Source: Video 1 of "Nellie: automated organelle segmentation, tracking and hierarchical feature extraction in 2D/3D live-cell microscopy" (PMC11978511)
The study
The authors built Nellie, software that segments organelles in live fluorescence movies, splits them into smaller parts, and estimates how each part moves from one frame to the next.

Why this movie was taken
It is one of a set of example movies from different organelles and microscopes. It shows a single-plane (2D) spinning-disk confocal timelapse of a cell with labelled endoplasmic reticulum (ER). Grey is the ER fluorescence; the ER label in the methods is CellLight ER-RFP. Those methods use primary human fibroblasts and U2OS cells; which one is shown here is not stated. No treatment is mentioned. The main view is a close-up; the white-bordered inset at top left appears to show the same field without the overlay. Cyan lines are the motion tracks interpolated by the software, absent from the first frame. ER 2D series were taken at 1.6 frames per second, probably including this one; playback repeats or holds images. No clock or scale bar is visible.

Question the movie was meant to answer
How does the labelled ER move between frames, and do the computed tracks match the movement seen?

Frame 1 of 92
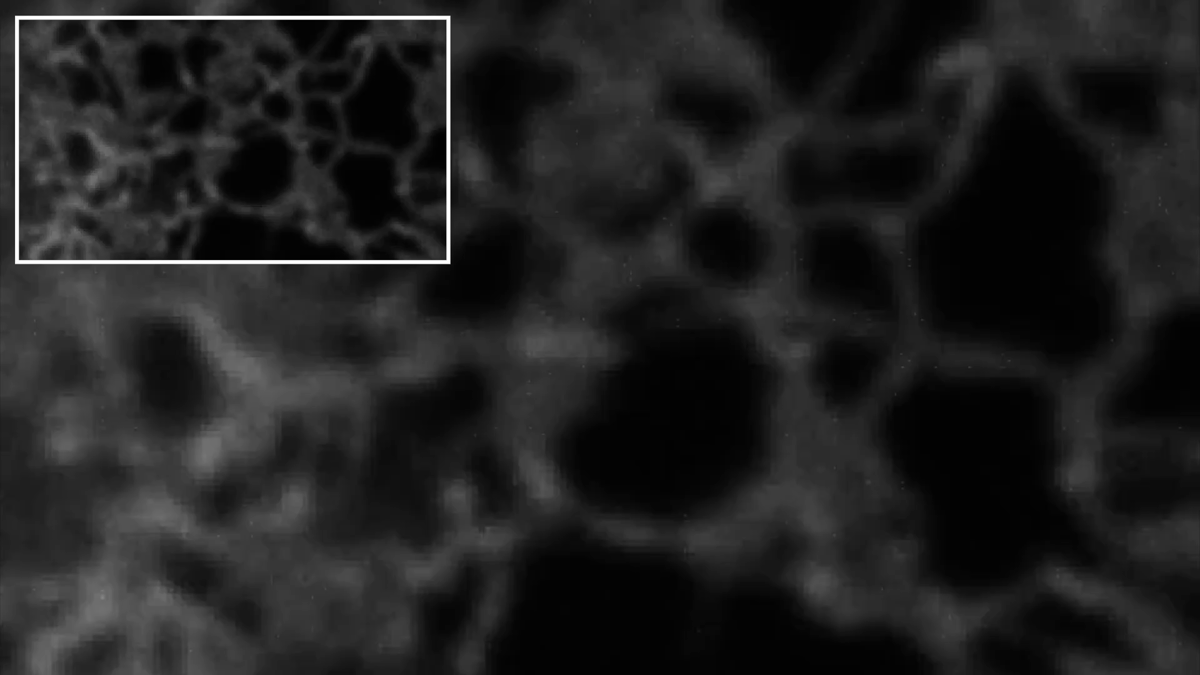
The endoplasmic reticulum (ER) is one continuous membrane enclosing a single lumen, drawn out into tubules and flattened sheets. CellLight ER-RFP carries an ER-targeting and KDEL retention signal, so the signal should report the lumen rather than the membrane itself. In other cells, reticulons and REEPs curve membrane into tubules, atlastins fuse tubules into three-way junctions, and motors or growing microtubule tips pull new tubules out. Fusion, junction sliding and ring closure continually remodel the mesh, which spreads protein folding, lipid synthesis and calcium storage through the cell. The movie asks how much of that motion occurs between closely spaced frames, and whether Nellie's tracks follow it.

Here the ER forms an open polygonal network: thin tubules meet at three-way junctions and enclose ER-free cytoplasm, some of it probably occupied by other organelles. Broader, evenly filled patches between the polygons are probably small sheets, or tubule clusters too dense to resolve. One side holds a brighter, more crowded ER, probably thicker cytoplasm closer to the cell centre, where overlapping membranes blur together. The network looks connected, without widespread fragmentation into vesicles. A single frame cannot show motion, and no tracks are drawn yet, so this is the reference layout.

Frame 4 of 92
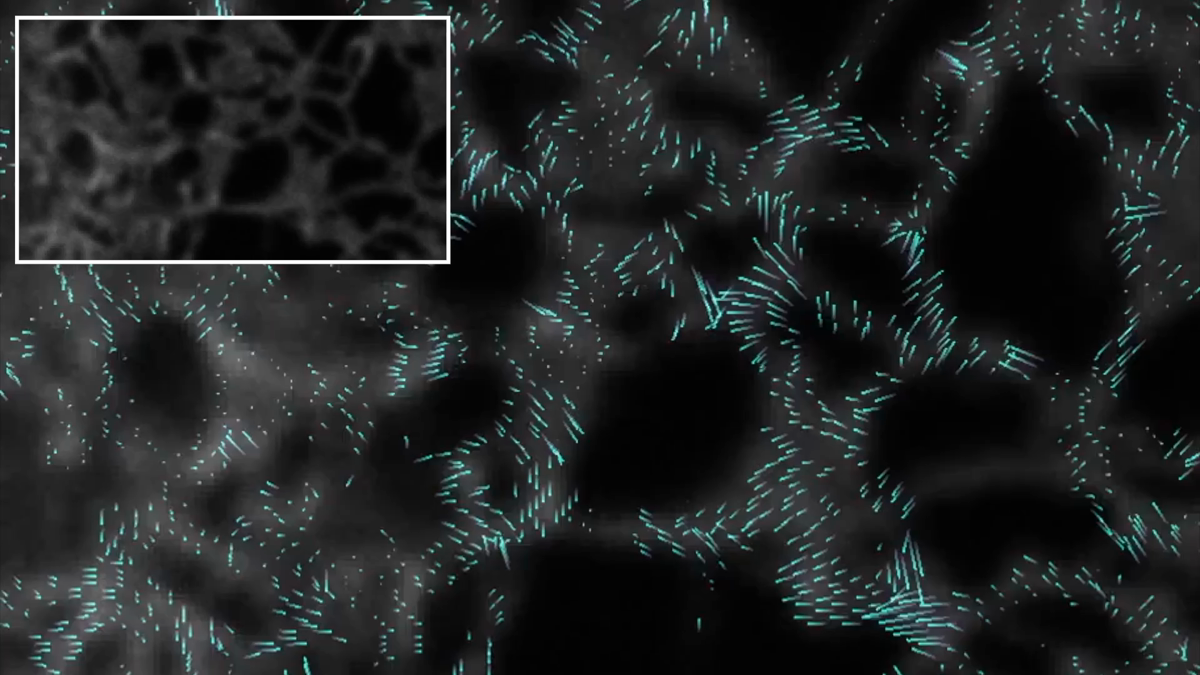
The ER is remodelling its tubular mesh, and the clearest change is a faint new tubule bridging the large ER-free space at lower right, from the central sheet-like region to the ER on the far side. It splits one polygon into two; the inset shows the same division. Such a bridge can form when a motor or growing microtubule tip pulls out a tubule that fuses on contact, probably through atlastin. The gap is only three to four blurred tubule widths, perhaps about 1 µm, and in COS-7 cells new tubules grow at 1.09 ± 0.75 µm/s (PMC11494354), so growth within one sub-second step would be fast but possible. An existing tubule swinging or moving into focus is an alternative, although no haze lay along this line before.

Elsewhere the mesh stays connected while junctions and walls shift: the large space to the left of the central sheet loses about a fifth of its area, and the wall below the largest right-hand space bows toward it. Tracks on that wall point the same way. There is no whole-field drift, so the motion is local. The new bridge carries no tracks, as expected if tracks start only from ER present in the first layout; that gap alone does not show a tracking failure. Crossing tracks near the sheet's lower end may be mismatches.

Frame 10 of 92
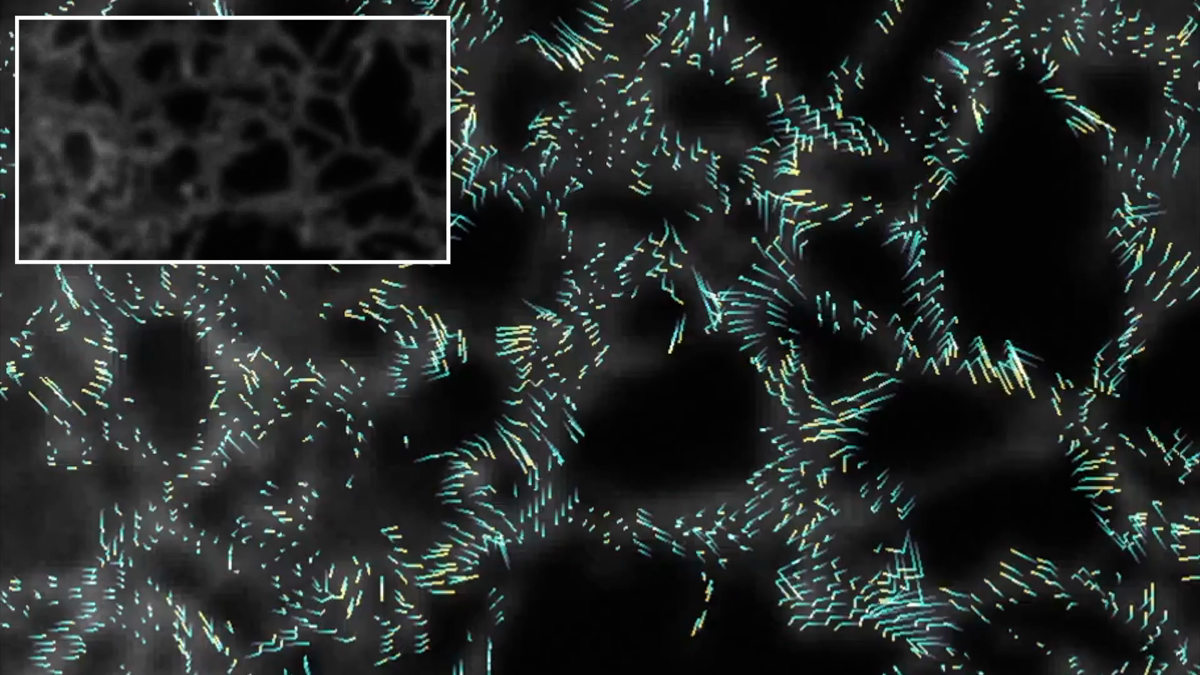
The ER keeps its connected mesh while individual tubules shift. The dim bridge found earlier persists but now runs obliquely: its far end rises by about half a blurred tubule width and merges into a broad ER patch below the three-way junction, so the polygon on one side narrows as the other widens. Sliding of that attachment toward the junction is the simplest reading, probably driven by membrane tension or a motor. The bridge also dims along its middle, so part of it may have tilted out of the focal plane. Above the large central space the small pore widens and darkens, and the ER strand separating the two becomes thinner or fainter, the opposite of a closing ring.

Most tracks have gained one segment, so this is probably a single acquisition step. Many bend sharply, with neighbours bending together. The clearest case is the wall below the largest right-hand space: it bowed toward that space in the previous step and now swings back by half a blurred tubule width or so, and its tracks turn with it. Such reversal suggests a tubule swaying between anchored junctions more than steady transport; in MRC5 cells most ER tubules fluctuate sideways under tension and a minority are driven by motors (PMC5705721). The bridge still has no tracks, and many in the fan beside the central junction were not extended.

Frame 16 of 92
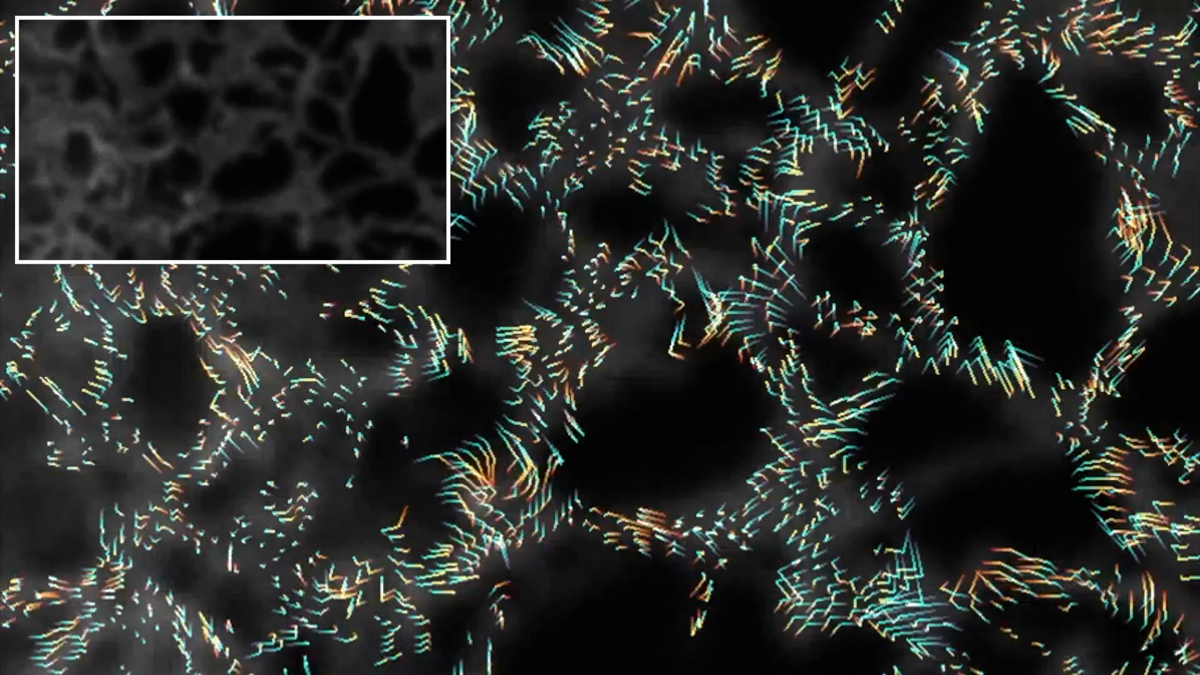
The ER is reshaping polygons by moving their walls, while the dim bridge stays almost where it was. The large central space now slants: the wall at its lower left retreats by about one blurred tubule width. The small pore above it narrows to a slanted gap and its darkest point shifts sideways, because ER signal now occupies much of its former area. A dark interior remains, so the pore has shrunk and shifted, not closed. Junctions sliding together, a small sheet spreading over one side or ER moving into focus could all do this. The bridge follows nearly the same oblique course and still joins the broad patch below the far junction, so its earlier slide has not reversed.

Beside the retreating wall, tracks curve inward from both sides, and the newest segments on the right-hand set turn down and left, matching the retreat. This probably reflects local junction movement. Long new segments along the lower wall are less certain, since sliding along an evenly labelled tubule is hard to detect. The shrinking pore and the bridge remain almost untracked.

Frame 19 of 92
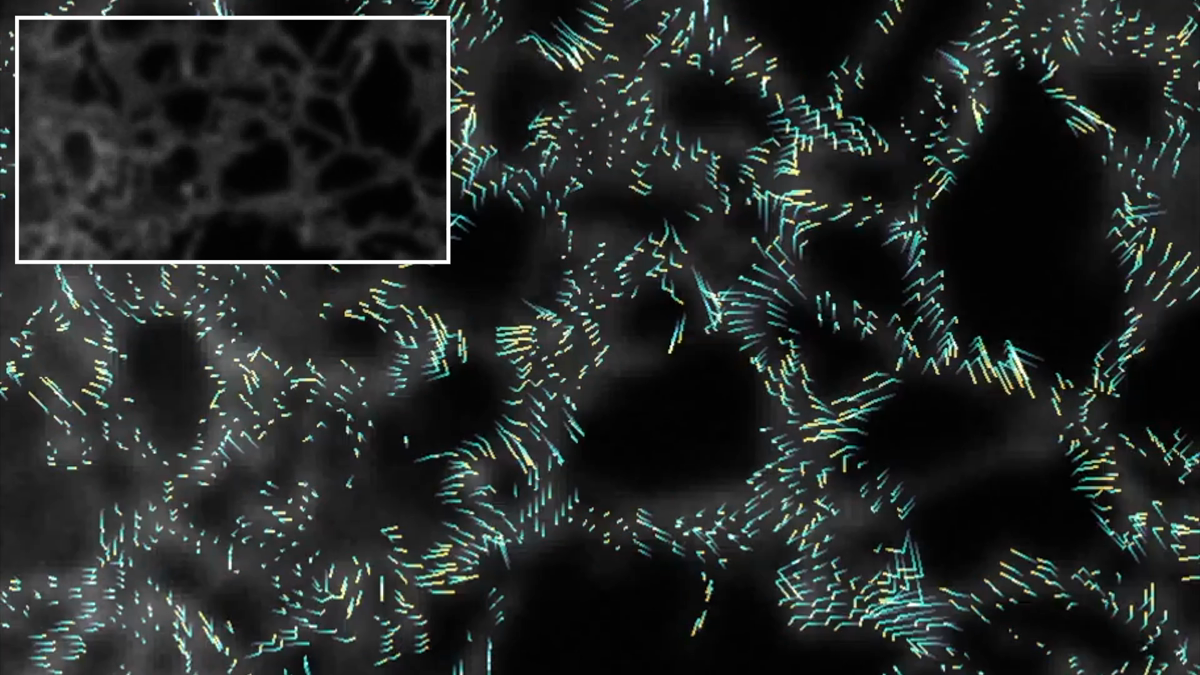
The ER did not advance here: playback has stepped back to the acquisition already shown at frame 10, so the changes are frame 16's remodelling seen in reverse. Tracks lost their last segments while keeping the earlier ones in place, and the mesh matches the frame 10 layout throughout. The small pore above the large central space is wide and dark again behind a faint ER strand, and that space no longer opens toward its lower left. The dim bridge keeps its oblique course to the patch below the far junction, in both acquisitions.

The pore's narrowing and the wall's retreat are therefore one displayed step, about 0.6 seconds if the 1.6 per second rate applies and no acquisitions were skipped. COS-7 junctions drift under tension with an effective mobility of only about 0.03 µm/s (PMC11494354), so a wall moving about a tubule's blurred width in that time more likely swayed, was pulled or shifted focus than crept by tension alone. The pore's reappearance says nothing about reopening, since it is replay. The removed segments curve around the retreating wall, supporting local movement there.

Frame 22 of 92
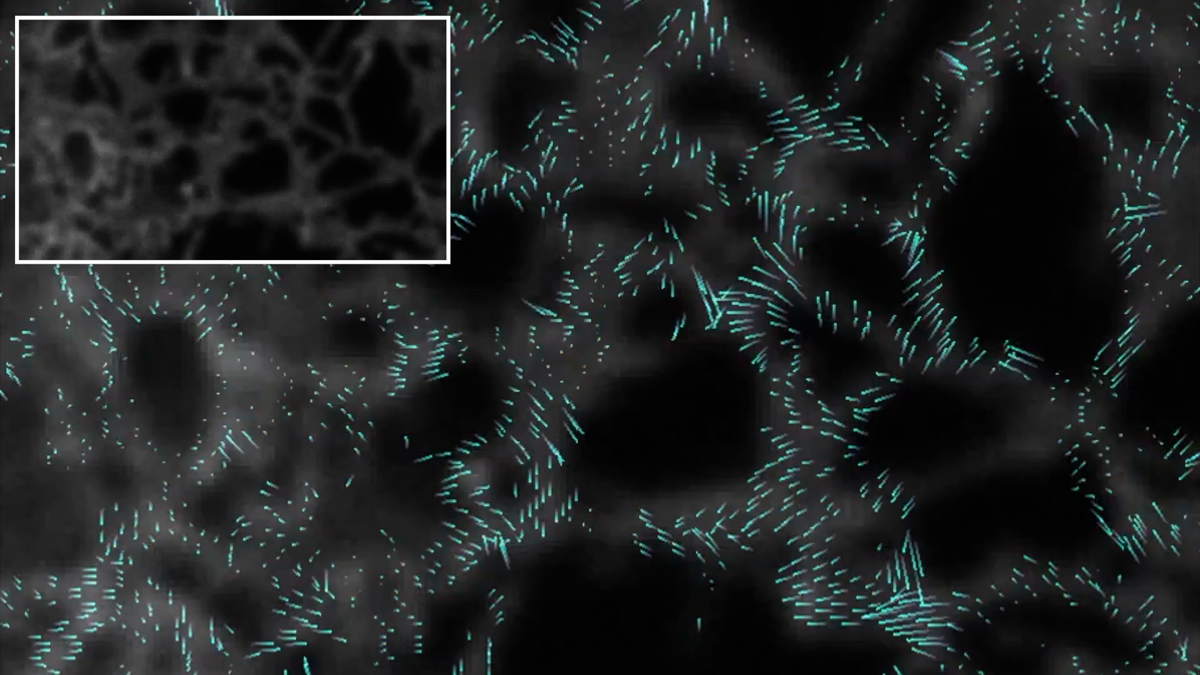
The ER is the same acquisition as at frame 19; only the tracks have stepped back, from two segments to one. The unchanged junctions, polygons, dark pore and bridge are therefore not evidence that the network is stable at this interval, and the bridge's diffuse far end adds nothing new about its earlier slide.

The mismatch does help in reading the tracks, which now describe the ER one acquisition before the image beneath them. The removed segments record the following step. Read in forward order, tracks on the wall left of the largest right-hand space run up and right, then turn downward; those along its lower wall turn sharply down and right. That lower wall really did swing back by half a blurred tubule width or so between these two acquisitions, so its tracks agree with the movement in direction, and neighbouring points turned together as a swaying tubule would. The left wall moved little in that step. Some of the longest segments along the evenly labelled wall may still be mismatches.

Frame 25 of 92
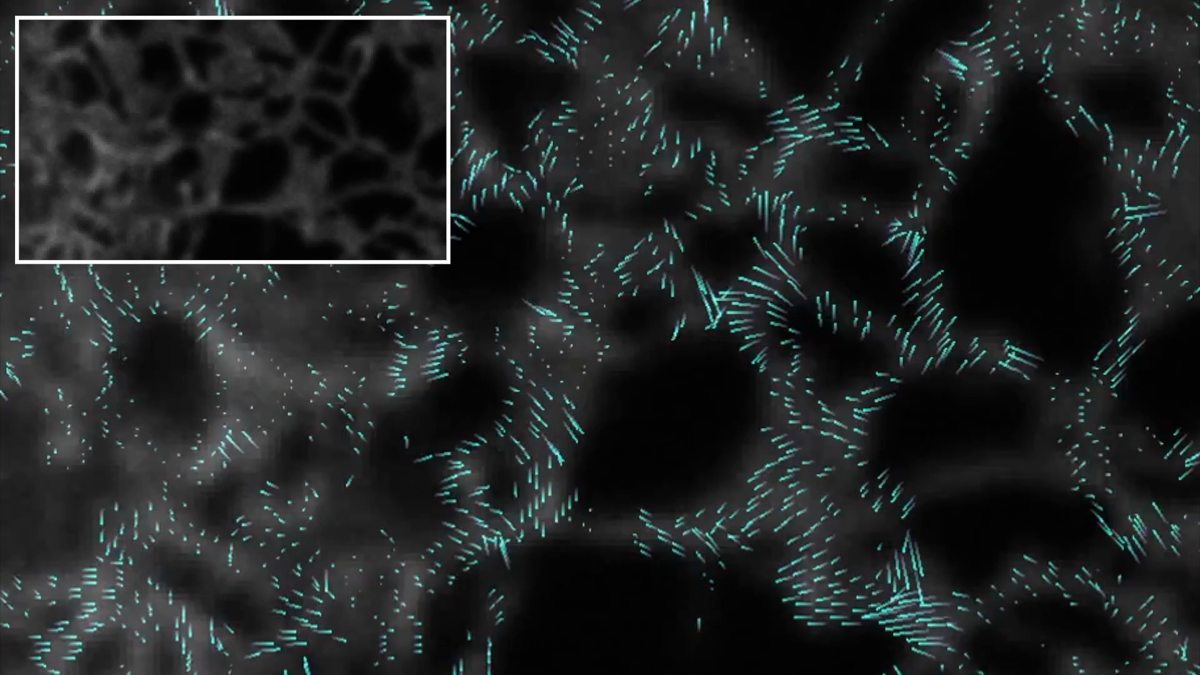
The ER image now steps back to the acquisition first seen at frame 4, while the tracks stay unchanged and so match it again. The differences from frame 22 are one remodelling step run in reverse. In forward order, ER withdraws from the lower-right corner of the large central space and fills in along its lower edge, so its slant is lost; the slanted pore above it to the right partly fills; the small pore above that space widens and darkens; and the bridge, arching here to a clear attachment on the far wall, rises toward the junction and merges with a broader patch.

Seeing the arched and oblique bridge in direct alternation supports a real shift of its far end, since the whole outer part moves by about half a blurred tubule width and its attachment changes form. Its middle is also brighter here, so some tilt through the focal plane probably contributes. Junction sliding and swaying tubules would explain these linked changes. The single-segment tracks describe the step leading into this layout; those beside the corner of the central space lie along the displacement of the sheet margin, but the bridge has none.

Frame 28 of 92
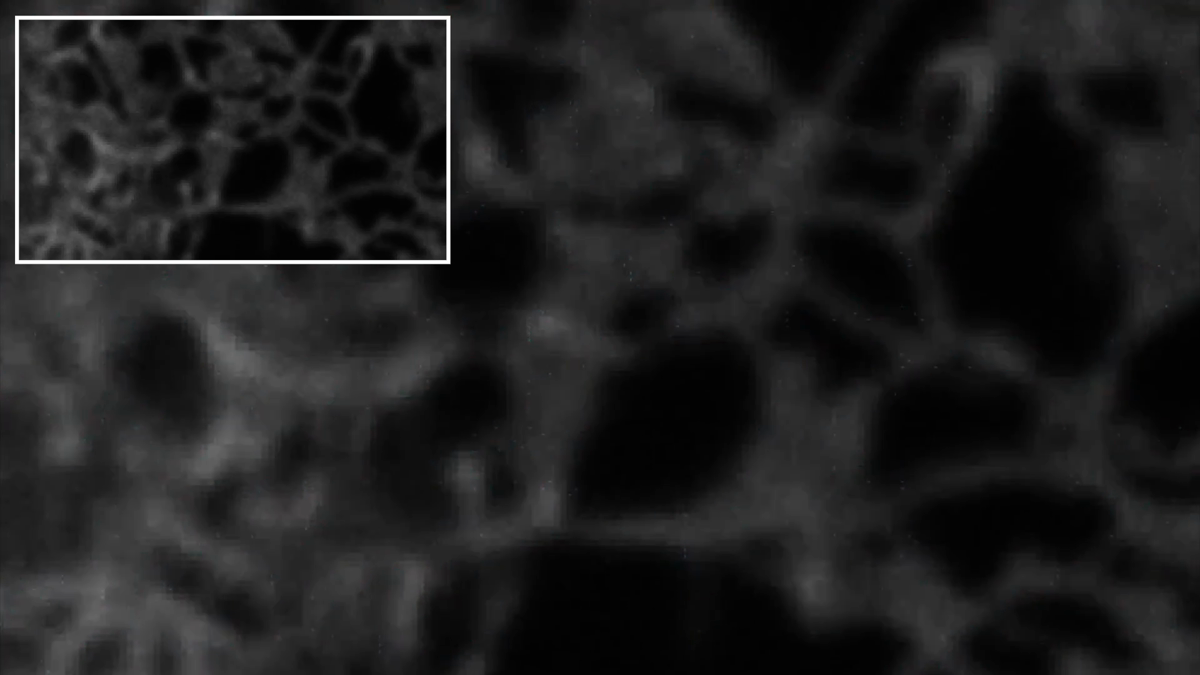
The ER has not changed: this is the same acquisition as at frame 25, and only the tracks have been cleared. The remaining faint points mark where the tracks start, so the overlay is back at the first acquisition while the image still shows the second. The bridge's presence therefore does not mean it was there at the outset, and the clear view of the small pore comes from losing the overlay.

Without the tracks, the central region appears as broad, even ER with tapering arms running into tubules, fitting a small sheet or an unresolved tubule cluster. The bridge arches from its margin to the far wall as a complete strand with no visible free tip, so if it grew and fused, that was already finished. A bright stub projects into the ER-free space to the left of the large central space, and a tubule curls into a hairpin at upper right. Either could be a free-ended tubule or one leaving the focal plane; a still layout cannot show growth.

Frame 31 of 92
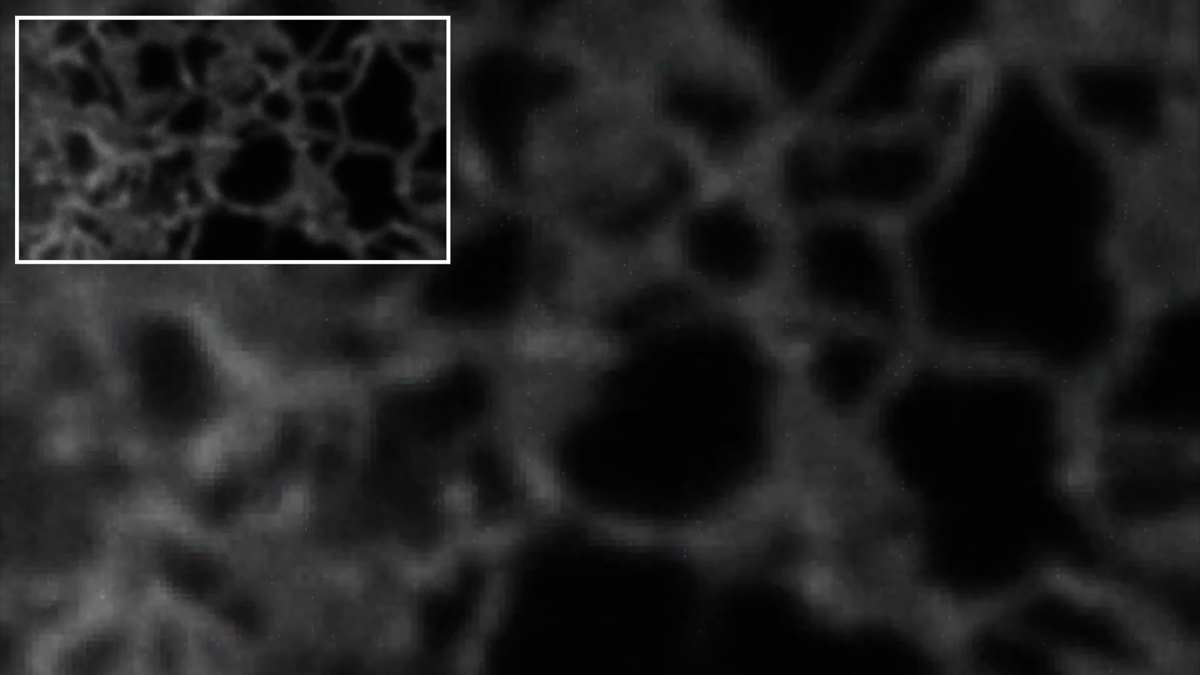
The ER has been rewound to its starting layout, the one shown at frame 1, so the bridge has not retracted and the rounder polygons are not a relaxation. In forward order the changes run the other way. The ER-free space at lower right begins undivided, with no haze along the bridge's later course; the large central space begins round and then shrinks by about a fifth as the sheet margin spreads into its lower right; the small pore above it begins as a shallow dim zone barely set apart from that space and becomes a distinct pore; and the round pore to its right stretches into a slanted one.

With no tracks in either view, this is the cleanest comparison of two neighbouring layouts. Many walls, pores and a sheet margin change together, yet the mesh as a whole does not drift, so the motion belongs to the network and not to the cell or stage. The hairpin tubule remains. The overall change is similar in size to each of the other steps in the loop, so it need not be a larger jump. The lack of any residual signal makes slight defocus a poor explanation for the bridge's absence; it lay well away from here or did not yet exist.

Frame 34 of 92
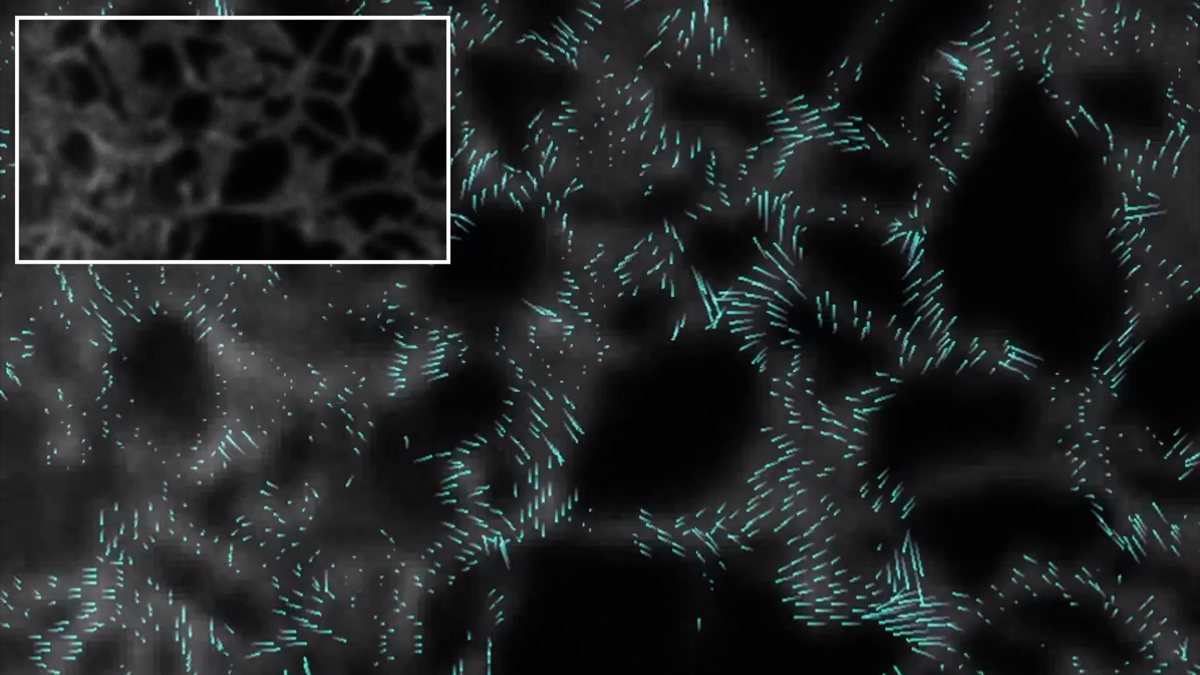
The ER moves several polygon walls together while staying connected, and the dim bridge again divides the large ER-free space at lower right. This is the step already seen at frame 4, replayed from the start, so it is the same bridging event and not a second one. The bridge spans the whole gap in one step without a visible tip. A tubule swinging across or moving up from well outside the focal plane would do this, but so would rapid growth and fusion: the gap is perhaps about 1 µm, which a fast-growing tubule could cross in 0.6 seconds. The images do not choose between them.

Beside it, the central sheet-like region spreads into the lower-right corner of the central space, while the round pore above stretches into a slanted opening. Neighbouring tracks lie along these displacements, fitting a sheet margin and its junctions shifting together, probably under membrane tension or motor pull. The bridge carries no tracks because tracks begin on ER present in the starting layout, and crossing segments at the sheet's lower end remain suspect.

